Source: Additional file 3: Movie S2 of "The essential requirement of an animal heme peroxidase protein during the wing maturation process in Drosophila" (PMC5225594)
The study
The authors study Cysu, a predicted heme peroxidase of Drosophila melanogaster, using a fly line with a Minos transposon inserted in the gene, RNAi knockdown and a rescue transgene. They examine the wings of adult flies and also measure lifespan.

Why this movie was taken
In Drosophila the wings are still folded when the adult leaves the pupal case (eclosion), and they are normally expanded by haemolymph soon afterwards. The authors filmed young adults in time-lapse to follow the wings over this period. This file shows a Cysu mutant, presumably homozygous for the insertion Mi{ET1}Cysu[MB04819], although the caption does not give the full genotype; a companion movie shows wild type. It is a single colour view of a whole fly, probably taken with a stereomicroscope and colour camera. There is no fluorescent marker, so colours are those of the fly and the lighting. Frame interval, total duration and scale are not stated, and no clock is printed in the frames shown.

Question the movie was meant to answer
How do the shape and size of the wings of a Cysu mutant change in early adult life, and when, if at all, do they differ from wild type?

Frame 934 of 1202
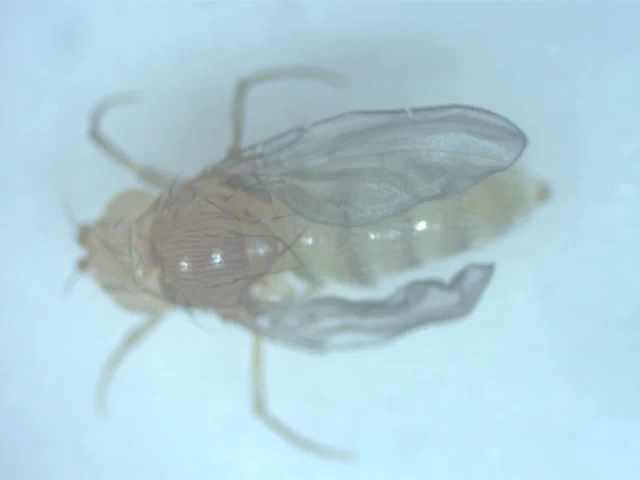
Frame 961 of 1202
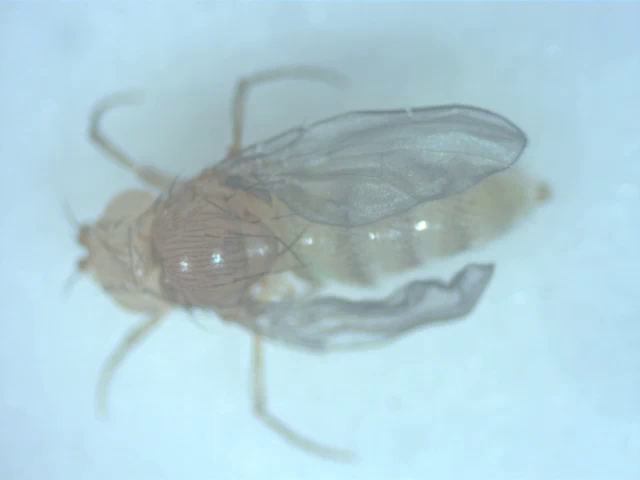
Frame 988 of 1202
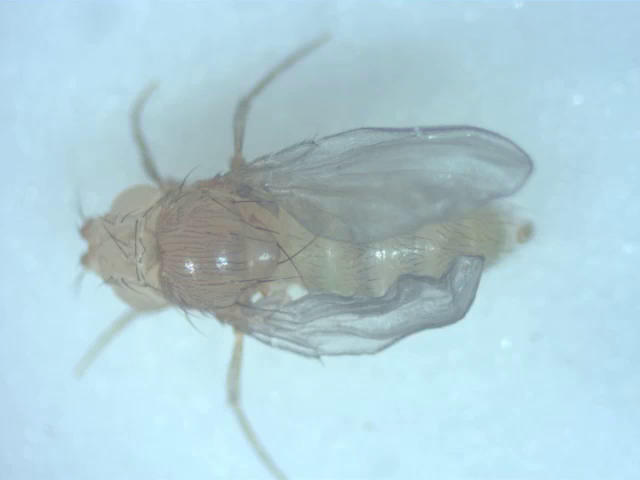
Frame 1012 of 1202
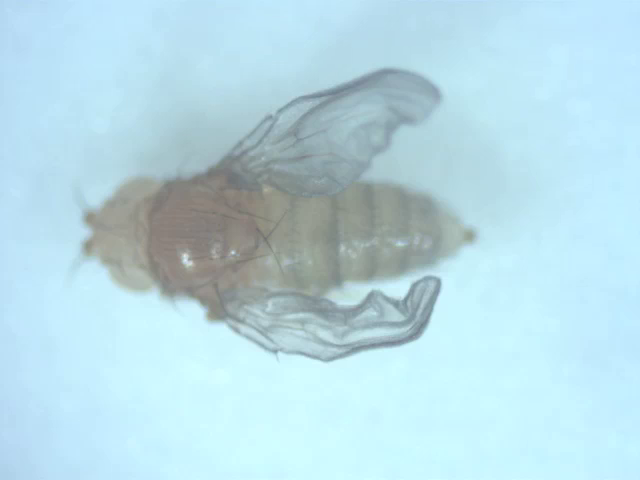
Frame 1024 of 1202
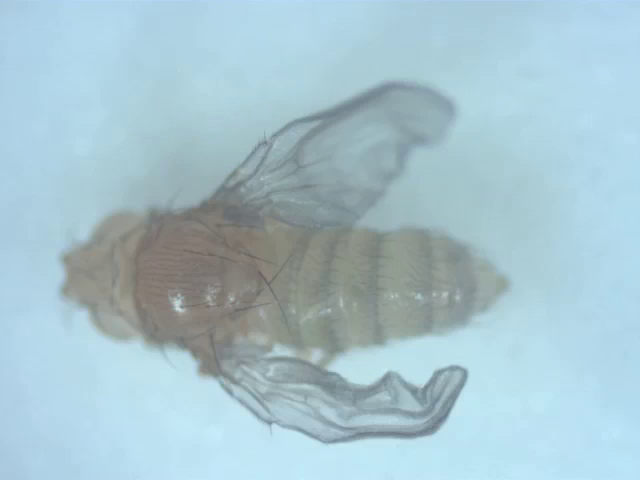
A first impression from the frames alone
A blade that had opened broadly then loses its flatness, on the trailing side and at the tip but not along the leading edge. Seen: at 988 the right blade is broad with a smooth convex rear margin. In the next still (already by 995) the rear margin is puckered and notched and the tip curls inward, while the leading edge stays an even arch. The deformity persists through 1029 and, in altered views, to 1201. Inference: expansion and maintenance of the flat blade are separable, and thick leading-edge veins may brace sheets that did not bond or stiffen. Damage during a probable recording gap is the main alternative. According to my notes, the wild-type companion holds its wings out in a similar way with smooth margins.

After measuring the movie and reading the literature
Mutant fly wing opens, then its rear crumples
In one wing of one Cysu mutant fly, a blade that had opened broadly is crumpled along its outer rear edge in the next photograph; the collapse itself was not filmed, and the source paper already shows very similar late, rear-side collapse after Cysu knockdown.

A newly emerged fly pumps blood into its folded wings, spreads them, and then hardens them. Did this Cysu mutant wing spread successfully and then lose its flatness? The evidence is 1 of 2 wings of one mutant fly. The decisive tests, undisturbed continuous filming and sections of the wing, cannot be run here, so cause and mechanism are untested.

The shape change is there. In stills 907 to 991 the right wing is a broad blade with a smooth rear margin. From 994 the outer rear margin is notched and the tip curls, and this lasts to the end. Outline solidity falls from 0.98-0.99 to 0.91-0.93, against 0.99-1.00 in the one wild-type fly. Thorax darkening broadly supports the time order, and matching left-wing folds suggest the same fly.

The first reader's account needs three corrections. The movie is a slideshow, and the change falls exactly at a cut, so the collapse was not watched and its speed is unknown. The wing was not simply flat beforehand: at 721-898 its outer rear part is creased, and it opens only across the cut at 904. The leading edge stays free of notches but bends at the tip and looks shorter in most later stills, partly because the wing tilts.

The best explanation is ordinary for this gene: a wing without Cysu can spread but is not properly stabilised, and its thin outer rear membrane fails first. The leading edge of a normal fly wing is stiffer than its trailing edge and tip (PMC6361194), so stout veins probably keep its line. Failed bonding of the two sheets is less well supported: gaps were sectioned in duox-knockdown wings (PMC4654585), but the source authors report none in Cysu mutants. Handling damage, or relaxation of a wing never fully opened, remain possible.

The source paper already makes the main point. Fig 6b shows Cysu-knockdown wings that expand and collapse within about three hours, crumpled distally and posteriorly with a mostly even leading edge, and the text concludes that Cysu maintains the adult wing. What remains is a detail: one wing of the insertion mutant, described as failing to expand (Fig 5a), opened almost smoothly first.

I also asked whether the wing re-buckled along its old creases, since both lie at about 0.6-0.8 of its length. The left wing, which never flattened, is notched in the same zone, so a shared weak zone explains this equally well.

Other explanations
(a) Handling or mechanical damage in the gap, about 17%. For: position, magnification and focus change at 904 and 994; a pale nick or adhering bit on the leading edge is seen only in 907-991. Against: the deformity follows the knockdown pattern, and the wild-type fly was also re-photographed across cuts with smooth wings (one fly). Cannot be excluded.
(b) Incomplete expansion: never fully flat, transiently opened by pressure or posture, then relaxed, about 17%. For: creases at 721-898, and the paper says mutants fail to expand. Against: smooth outline in all the stills of 907-991. Overlaps with the main explanation.
(c) Viewing angle only, about 4%. For: out-of-focus tip and shortening. Against: notches persist in several postures to 1201; wild-type wings held out show none.
(d) Different fly or misordered stills, about 2%. Against: matching left-wing folds and broadly monotonic darkening.

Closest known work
Nearest: PMC5225594 (source; opened): same gene, late collapse after full expansion in RNAi, distal-posterior in Fig 6b. Differs in genotype and in saying the mutant fails to expand. Left as new: only that one insertion-mutant wing opened almost smoothly before crumpling. 
PMC4654585 (opened): Duox and Cysu stabilise the wing; Cysu knockdown gives cupped wings; duox-knockdown sections show gaps between cuticle sheets. No time course after eclosion, no Cysu sections. 
PMC6361194 (opened in part): stiff proximal leading edge and compliant trailing edge and tip in normal fly wings. 
PMC11634967 (opened in part): pressure unfolds the wing and tanning and sclerotisation then stabilise its shape; the passages read describe normal deployment. 
PMC5450314 (search summary only): leading-edge vein and stiffness contrast in honeybee forewings.

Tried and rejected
Timing the collapse: impossible, it falls in a cut. Leading-edge straightness as a test of bracing: rejected, wild-type wings score lower because of posture. Area and length loss as proof of collapse: downgraded because tilt mimics it. Chord at 0.7 of length: no fall at 1015. Thorax length for frame 898 in a check was misplaced on the head; corrected in a check. Crease memory: the left wing shows the same zone without having flattened, so the idea was lowered. Misordered stills: unlikely, given thorax darkening. Fig S2: not available.

